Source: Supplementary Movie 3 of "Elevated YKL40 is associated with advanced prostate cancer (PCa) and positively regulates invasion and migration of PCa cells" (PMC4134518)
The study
The authors measure the secreted glycoprotein YKL40 (CHI3L1) in human prostate cancer cell lines and patient tissue, then lower or raise it in cultured cells and test migration, invasion and growth in soft agar.

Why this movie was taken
It belongs to the monolayer scratch assay on LNCaP cells treated with siRNA. Movies 3 and 4 are the scrambled-siRNA control and the YKL40 siRNA (siYKL) pair; the paper does not say which is which. Movie 3 is probably the scrambled control, as controls are listed first, but this is unsure. Cells formed a confluent monolayer on poly-ornithine in 96-well plates, were scratched with a 96-pin wound maker, and were imaged in an Incucyte at 10x every 2 h. The assay uses mitomycin C before scratching to limit proliferation. No fluorescent marker is described. Single panel; the light central band is the scratch, and the dark side shading is probably a software overlay, not explained in the paper. The printed clock runs from day 0, 0:00 to day 2, 0:00 (48 h). A scale bar is present but not legible.

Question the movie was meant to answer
Do the LNCaP cells at the wound edges move into the scratch over two days, and if so how far, for comparison with the paired condition?

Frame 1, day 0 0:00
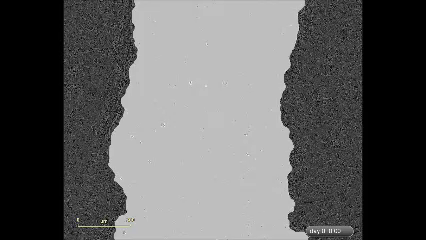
The system is a sheet of LNCaP cells, a human prostate cancer line derived from a lymph node metastasis, that has just lost a strip of its cells. LNCaP cells are epithelial, joined by E-cadherin junctions, and are known to grip plastic weakly, which is probably why the wells carry poly-ornithine; in other work that coating improved their attachment but slowed their closure of a similar scratch by about a third (PMC4223027). In a wounded epithelium, edge cells lose contact with neighbours on one side, activate Rac and polymerise actin into lamellipodia, form new adhesions and pull on the cells behind. Mitomycin C limits division, so closure should mainly report migration and spreading. The experiment asks whether this depends on YKL40, a secreted glycoprotein that could act back on the cells releasing it; whether these cells have been depleted of it is uncertain.

At time zero the wound is fully open: the two sheets face each other across bare substrate, with no spread cells between them, only scattered specks that are probably debris. The margins are scalloped and uneven, as expected where a pin tears out cohesive clusters, so these lobes are not evidence of migration. The shading over the sheets, probably a software mask, obscures individual cells, so any advance has to be read from cell material appearing on the bare strip.

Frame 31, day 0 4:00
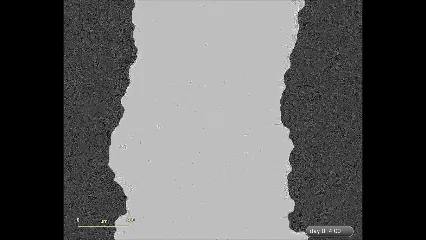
The edge cells have begun to respond, extending protrusions onto the bare substrate before the sheet itself has advanced much. By 2 h a thin fringe of cell material has appeared beyond the original margin, mainly on the right-hand sheet, and by 4 h it is broader and bristles with fine processes pointing into the wound. The left-hand sheet lags, with its clearest fringe in the recess beside its lower lobe. The processes were absent at time zero and reach outward, so they are more likely actin-driven filopodia or narrow lamellipodia than retraction fibres, though this magnification cannot separate the types. Probably the cells are testing the poly-ornithine and building first adhesions; the gain is only a few percent of the gap.

The shaded outline has not moved, so it probably marks the initial scratch, and the cells that pass it show the advance.

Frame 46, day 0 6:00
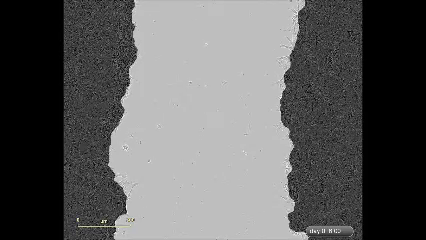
The edge cells are moving from probing to spreading, though only along some stretches of the margin. On the upper right-hand sheet, the short bristles of 4 h have lengthened and some now splay from a broader base. In one recess, cell material fills the space between processes as a fan, probably a lamellipodium spreading where early contacts have held. On the left, processes in the recess beside the lower lobe have also lengthened, while most of that edge has barely advanced.

The single straight process on the lower flank of the right-hand bulge is no longer distinct and short, fuzzy extensions sit there instead, suggesting that protrusions turn over and not all become stable footholds.

The bulge itself remains nearly bare. In other epithelia outward-curving edges favour crawling by lamellipodia (PMC12527913), so curvature alone does not explain this pattern; local adhesion or scratch damage may. The longest processes, beside the left lobe, span about a tenth of the gap, and cell bodies cannot be seen to follow.

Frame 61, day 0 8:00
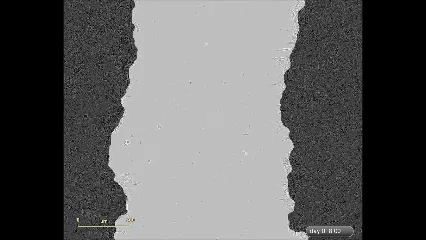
The edge cells are still feeling out the substrate, and the two sheets remain out of step. On the upper right-hand margin, the longest processes reach slightly farther than at 6 h, and the fringe at their base looks denser. That would fit cells renewing protrusions and widening their contacts where adhesion has already held. Their straighter, more parallel look may be partly compression, so I would not read it as alignment.

On the left, the separate processes beside the lower lobe have given way to a coarser, granular patch with little net gain, perhaps because they are merging into a spreading edge or partly retracting. Elsewhere that sheet has added only a small tuft near the top and a faint process in a recess, and the right-hand bulge remains nearly bare.

At 8 h the gap has scarcely narrowed. Protrusion is outpacing any visible sheet movement, consistent with the slow migration known for LNCaP, so this lag alone says nothing about YKL40.

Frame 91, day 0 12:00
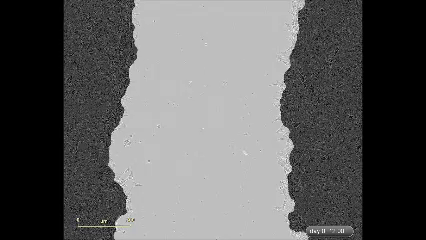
The right-hand edge cells are now spreading along more of their margin, not just at a few footholds. Between 8 and 12 h the fringe in the recesses below the bulge widens and becomes coarser and more textured, which fits thicker cell material, perhaps cell bodies, following the first thin protrusions. The bulge, nearly bare until now, has put out short processes. Its cells were therefore slow to start rather than unable to respond, which weakens the idea that scratch damage had disabled them.

Single processes are still brief. One on the bulge's upper flank shoots out to about 15% of the gap at 10 h and has drawn back to about a tenth by 12 h, while staying attached. The long parallel processes higher on this margin are gone by 12 h, leaving a shorter, denser fringe, so they were either brief probes that retracted or partly compression, and I would give their reach at 8 h less weight.

On the left, the granular patch beside the lower lobe now has branched outlines, more like spreading cells than retraction, but most of that sheet has hardly moved. Protrusion is spreading along the edge faster than the gap is closing.

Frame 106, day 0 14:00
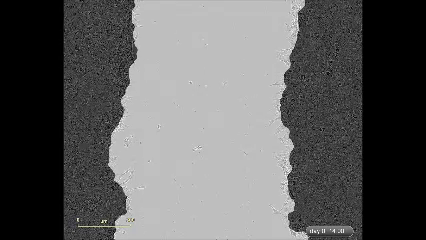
The edge cells are extending individually more than the sheet is advancing. Beside the left sheet's lower lobe, the branched patch of 12 h has resolved into several long, slender outlines slanting into the wound, and a separate process from the lobe has become longer and more distinct. This supports spreading over retraction there. Cells probably polarise and stretch along the substrate while their rear stays attached to neighbours. LNCaP cells are known for a spindly shape with long processes, so this need not mean they are leaving the sheet.

On the right-hand bulge, the upper process has persisted for 2 h and one on the lower flank has lengthened, so some contacts are holding. The fringe in the recess below is slightly wider and coarser, perhaps as more cell material follows.

Most of the left margin remains quiet and the gap is nearly as wide as before. The bright fragment in mid-wound is isolated from both edges and probably loose debris, so it is not evidence of migration.

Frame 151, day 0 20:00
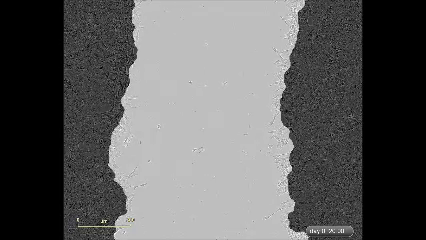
The right-hand sheet is now turning protrusions into ground gained. In the recess below the bulge its coarse fringe widens by 16 h and then mostly holds, its farthest parts covering roughly a tenth of the local gap. The fringe near the top of that margin also thickens. This supports cell material following the first protrusions, probably as new adhesions mature and actomyosin pulls cell bodies forward, although nuclei cannot be followed.

Individual cells keep remodelling. Near the bottom of this margin, a forked process shortens, then by 20 h a long, thin one slants into the wound, perhaps a new extension or a cell stretching while its rear stays anchored. On the left, the cluster of slender outlines thins to two main ones, so some did not last. Granular material now lines the recess above them and nears a clump that has lain there apart from the sheet since 2 h, probably a displaced cell or remnant, so not all the cover in that recess came from the edge.

The wound is still wide open. The mid-wound fragment has stayed put while changing outline, so it may be a stuck cell remnant rather than loose debris.

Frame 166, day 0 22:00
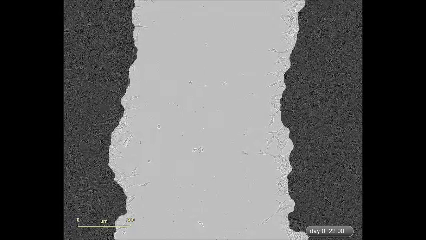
The right-hand edge cells are extending farthest in the recess below the bulge, where their fringe now shows branched, angular outlines, as if several stretched cells lay side by side with bare gaps between them. From its lower border a thin process with a brighter swelling reaches nearly a fifth of the way across the local gap. It could be a cell elongating while tethered behind, or a new extension meeting material already lying there, since a speck near its tip was present at 20 h. The whole frame is crisper than the last, so some of this detail may be newly resolved rather than newly grown.

On the bulge, the slanting process has given way to a more broken fringe, suggesting continued turnover. The long slanting process near the bottom persists, so its attachment has probably held for 2 h. The left sheet adds a thin process near the top but little ground. Advance remains local, with most of the wound open.

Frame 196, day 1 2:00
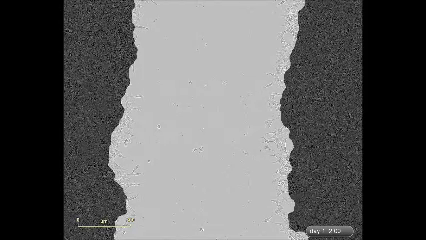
The edge cells are giving up their longest reaches while the broader fringe behind them holds or thickens, so ground is being kept by spread cell material rather than by single long processes. On the right-hand sheet, the process from the recess below the bulge is gone within 2 h, probably because its adhesions failed under tension or the cell shortened. The speck near its tip remains, favouring the earlier idea that the process had met separate material; its reach of nearly a fifth of the gap was not lasting advance. The long slanting one near the bottom draws back and thickens by 24 h, and at 26 h a short outline lies farther out on the same line with bare substrate behind it, perhaps a cell whose link to the sheet has thinned or parted.

The branched fringe in the recess persists and edges slightly forward. The bulge's fringe has widened, and an outline off its lower flank now sits just clear of the margin, so edge cells may be loosening there too. On the left, the long process beside the lower lobe first extends, then gives way to several shorter, parallel ones, suggesting more cells are now protruding there, although their straightness may be partly compression. After 26 h, both sheets are active, but most of the wound remains open.

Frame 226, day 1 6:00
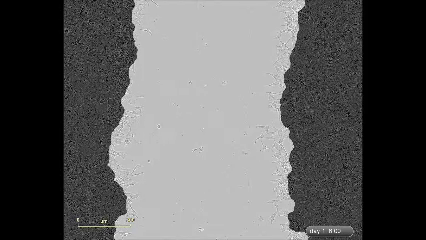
The right-hand edge cells below the bulge are now advancing as a group. Their branched outlines move farther out at both 28 and 30 h, and the front now reaches about a fifth of the local gap. Only a single, short-lived process in this recess got nearly that far at 22 h, so this steadier gain is better evidence of migration. The group may have two sources: as it grows, the outline that stood off the bulge's lower flank at 26 h shifts down into its upper part and the flank is left bare, so some of these cells probably came from the bulge and others from the recess. The front has also loosened, with slender, angular outlines and bare patches lying ahead of a denser fringe. These cells are probably stretching forward faster than those behind can follow, perhaps with fewer lateral contacts, but whether any has separated from the sheet cannot be resolved.

On the left, granular material fills the main recess more evenly and more short processes project above it, so that sheet is also spreading, though less far. Near its top, a straight process has become angled then curved, suggesting its contacts are being remodelled. Most of the wound is still open at 30 h.

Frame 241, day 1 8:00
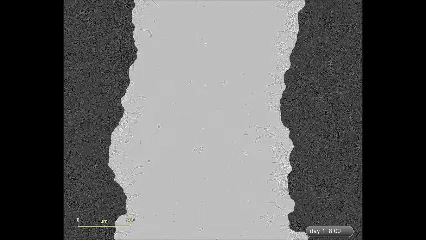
The leading cells in the recess below the right-hand bulge are holding their ground rather than gaining more. Their farthest outlines stay about a fifth of the way across the local gap, so these contacts have lasted 2 h, unlike the single process of 22 h. The group is still remodelling: its upper part becomes more branched, while angular outlines at its lower side disappear, probably because those cells shortened or retracted toward the denser fringe. Advance therefore looks stepwise, with new adhesions perhaps having to hold before cells behind can follow.

Protrusion is spreading elsewhere. The fringe on the bulge widens slightly, though its lower flank remains bare, and near the bottom of this margin branched outlines now extend farther out, as if a second patch of cells were stretching forward. On the left, longer, curved processes rise beside the lower lobe while several straight ones on the lobe shorten. At 32 h the edges are active, but most of the wound is still open.

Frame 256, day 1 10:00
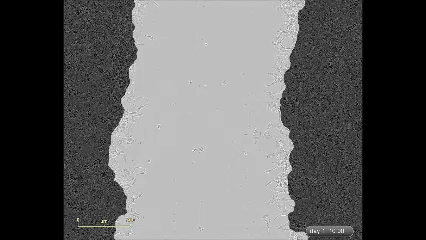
The leading cells below the right-hand bulge are reorganising rather than advancing. Their front still reaches about a fifth of the local gap, but the branched network of 32 h has become two compact clusters of outlines, with barer substrate between them and toward the sheet. These cells have probably shortened their processes and rounded up partly around contacts that held for 4 h. That strengthens the suggestion of looser lateral contacts, though thin tethers could be invisible here.

Farther down this margin, slender processes slant out from the dense fringe, longer than the single short one there before, so cells behind are still protruding. The second patch near the bottom has thinned and made no further gain.

On the left, a cell seems to be leaving the sheet. The process near the top, curved by 32 h, has drawn into a compact outline about a tenth of the way across, with bare substrate between it and the margin, so its rear has probably let go or been reduced to an unseen strand. Processes above the main recess have lengthened into arcs, while the curved ones beside the lower lobe have thickened toward their tips and thinned at their bases without losing reach. At 34 h, remodelling again outpaces closure, and most of the wound is open.

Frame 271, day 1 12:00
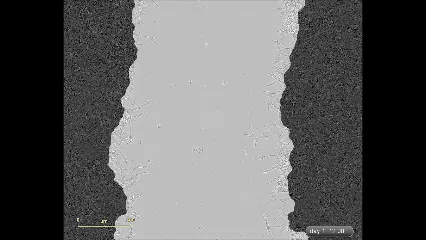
The edge cells have switched back from shortening to stretching, and on both sheets. Below the right-hand bulge, the two compact clusters of 34 h have opened again into angular, branched outlines, the farthest now a little under a quarter of the way across the local gap. Its tip comes up against a small object that has lain on the substrate since the scratch, so that object should not be counted as reach. The compaction was therefore temporary, and the cells probably kept enough adhesion to re-extend from where they had paused, which supports stepwise advance. Below them, the slender slanting processes have also lengthened.

On the left, the arcs above the main recess have straightened into two roughly parallel processes reaching nearly a fifth of the gap, as if slack extensions had come under tension between a new contact ahead and the sheet behind. The two outlines beside the lower lobe have lengthened too. Near the bottom right, however, a long outline lies almost along the wound, so not all elongation is forward. At 36 h, most of the wound remains open.

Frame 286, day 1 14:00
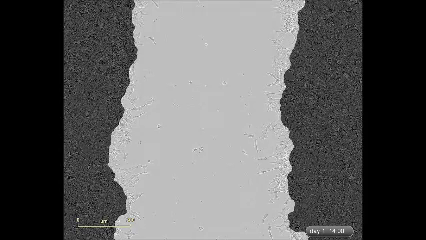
The leading cells below the right-hand bulge are holding their front while loosening from one another. Their farthest outlines stay about a quarter of the way across the local gap, but the branched network of 36 h has broken into separate pieces: a short curved outline, a straight one lying along the wound, and barer substrate between them and the sheet. Links have probably thinned or retracted, again suggesting weak lateral contacts, though faint tethers could be missed. The outline lying along the wound suggests that at least one cell is not oriented forward.

Just below, two processes have straightened, and the lower reaches slightly farther than at 36 h, as expected if tips stay attached while tension builds toward the sheet. On the left, the upper process above the main recess has lengthened slightly and curved again, so any tension there was not sustained, while those beside the lower lobe have become straighter and slimmer. At 38 h, cells are changing shape more than the sheets are closing the wound.

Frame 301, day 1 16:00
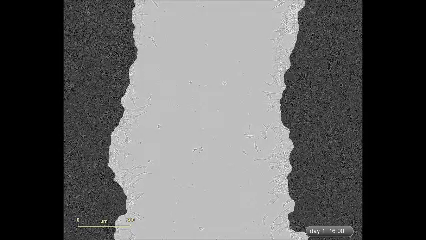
The cells behind the leading group below the right-hand bulge are beginning to occupy the barer ground between that group and the sheet. A compact, branched outline now lies there at 40 h, where only faint material was visible at 38 h, so followers are probably stretching into the space, although leaders extending backward could look similar. The outline that lay along the wound at 38 h persists but now slants. The leaders' front creeps to a quarter of the local gap. The farthest outline has become brighter and more compact as it comes to cover the small object that has lain there since the scratch; a cell has probably moved onto it and thickened, though the object may add to the brightness.

Just below, the lower of the two straightened processes has gone while the upper persists, so the suspected tension there ended in detachment or shortening, not lasting advance. On the left, the upper process above the main recess has shortened into a hook, and those beside the lower lobe have bent into arcs. Local filling-in continues, but most of the wound remains open.

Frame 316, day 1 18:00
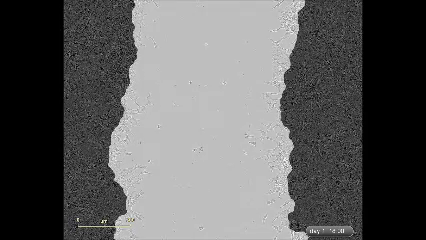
The cells behind the leading group below the right-hand bulge are adding ground close to the sheet, while the leaders contract in place. At 42 h the fringe in this recess is denser and broader, with fine, branched texture where separate outlines and barer substrate lay at 40 h, which fits more cells spreading from the sheet. The leaders are now a few compact outlines, still about a quarter of the way across the local gap. The slanting outline behind them is gone and a small, angular one sits slightly farther out, so it was probably a leader's rear that was drawn in, not a follower.

Just below, the remaining straight process has broken into faint traces, probably through detachment or shortening. On the left, the hook above the main recess has become a branched outline, and the arcs beside the lower lobe are shorter and more irregular. A wide strip between the sheets remains uncovered.

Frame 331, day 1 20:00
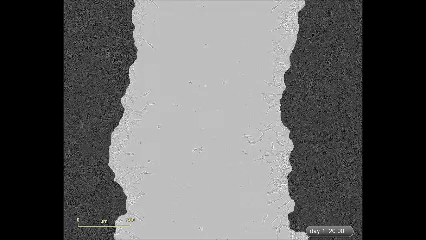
The leading cells below the right-hand bulge have stretched out again without gaining ground. The compact outlines of 42 h have given way by 44 h to a long, hooked outline whose tip stays about a quarter of the way across the local gap, while its inner end runs back toward the sheet as an almost continuous strand. It could be one very elongated cell or several joined end to end. Either way, some leaders are probably still tethered, so the looseness seen earlier need not mean they had separated.

Behind them, the upper part of the fringe has opened into thin outlines with bare substrate between, so I would credit less of its 42 h density to new cell material; this frame is also crisper.

The bulge's lower flank, long bare, now bears slanting processes. On the left, two long processes have re-formed above the main recess and the one near the top has straightened. Most of the wound remains open.

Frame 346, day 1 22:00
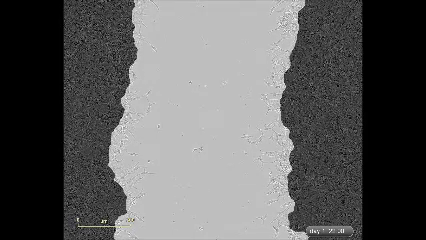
The leading cells below the right-hand bulge are keeping their stretched shape for once, instead of contracting after they extend. Their hooked outline lasts from 44 to 46 h, with its tip at or slightly beyond a quarter of the local gap, and its inner end still runs back toward the sheet almost continuously. That favours a real tether over a chance alignment, and suggests that adhesion and pull are roughly balanced along it. Just below, outlines that pointed outward have become a shorter, forked one, so neighbouring cells are still remodelling.

On the left, several roughly parallel processes beside the lower lobe have lengthened, the longest, though faint, reaching a little over a fifth of the gap. This sheet's reach is thus approaching that of the right-hand leaders, but with thin extensions rather than spread cells. The two processes above the main recess have bent into arcs, and the slanting ones near the bottom right have shortened or detached. Most of the wound remains open.

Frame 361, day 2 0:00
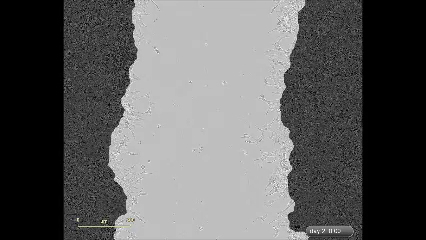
The cells finish the 48 h much as they have behaved since the first day, keeping their foothold while their thin extensions come and go. Below the right-hand bulge, the leaders' hooked outline persists for a third frame, now a little over a quarter of the way across the local gap, though its strand toward the sheet looks more broken, so the tether is less certain. Just below, the forked outline has become broader and more angular, as neighbouring cells reshape.

On the left, the long parallel processes beside the lower lobe have broken into shorter outlines, but some of these remain about a fifth of the way across, so tips or cells probably stay attached there while the links behind them thin. Near the top, the straight outline has drawn into a compact one well clear of the sheet. Its front is slightly ahead and its rear no longer reaches back, so a single cell has probably let go behind and pulled its body forward. Since 34 h this cell has moved more along the wound than into it.

These LNCaP cells do enter the wound, but material covers only about a tenth of the gap from each side. That fits slow, protrusion-led migration; any role for YKL40 requires the paired movie.

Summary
LNCaP cells at a fresh scratch edge lose neighbours on one side, which in other epithelia triggers actin-driven protrusion, new adhesion and pulling on the cells behind. Here the margins were bare at 0 h. By 4 h, edge cells had put out fine processes, mainly from the right-hand sheet and from the left recess beside the lower lobe, and by 12–14 h the right-hand bulge had joined in. From about 16 to 30 h, coarser material filled the right-hand recess and the left one, probably as cell bodies followed the first protrusions. A leading group below the right-hand bulge reached about a fifth of the local gap by 30 h and a quarter by 40 h, then crept a little farther by 48 h while compacting, stretching and rearranging. Near the top of the left sheet, one slender outline separated from the margin by 34 h and then moved more along the wound than into it, probably a single cell leaving the sheet. Long processes repeatedly formed and disappeared, while the denser fringe behind them was largely kept. This suggests that lasting adhesion and following cells, more than protrusion itself, limited the advance. Most of the wound stayed open.

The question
Yes, edge cells enter the scratch, but not far. Against the outline left from 0 h, new material covers about 8% of the gap at 14 h, 15% at 30 h, 18% at 40 h and 20% at 48 h, roughly 8% from the left sheet and 11% from the right. The farthest leaders end a little over a quarter of the way across. The movie answers the migration part clearly and the distance only partly: the overlay hides the sheets, nuclei are not visible, compression blurs fine processes and the scale bar is illegible. It cannot settle the comparison. In the paired movie about 15% of a similar gap is covered by 48 h, but with one field each and the treatments unassigned this says nothing firm about YKL40.

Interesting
First, the cells covered ground at a steady rate of about 0.5% of the gap per hour for the first day and roughly half to two thirds of that on the second, without stopping. Mitomycin C stress, lack of pushing from behind or strong grip on the coating could explain the slowing; in other work poly-ornithine improved LNCaP attachment but cut scratch closure by about a third (PMC4223027). I am moderately sure of the slowing, not its cause. Longer imaging with different mitomycin doses and substrates, plus a viability dye, would test these.

Second, the farthest leaders lie in front of a recess, but part of the group probably came from the lower flank of the outward-curving bulge above it, where an outline stood off the margin at 24–26 h and the flank was then left bare. Convex edges favour lamellipodial crawling in other epithelia (PMC12527913), so curvature may have contributed after all, along with local adhesion or scratch damage. With one field and frames 2 h apart, I have low confidence. Patterned wounds of defined curvature and labelled nuclei would test it.

Third, the leaders alternated between compact and stretched shapes, with a strand toward the sheet that was sometimes nearly continuous. They may be weakly joined cells moving stepwise under tension, and the outline that left the left sheet fits weak lateral contacts too. I am fairly sure of the shape changes, but unsure of the tether. Imaging membrane, E-cadherin and paxillin reporters at minute intervals, with myosin inhibition, would test this.

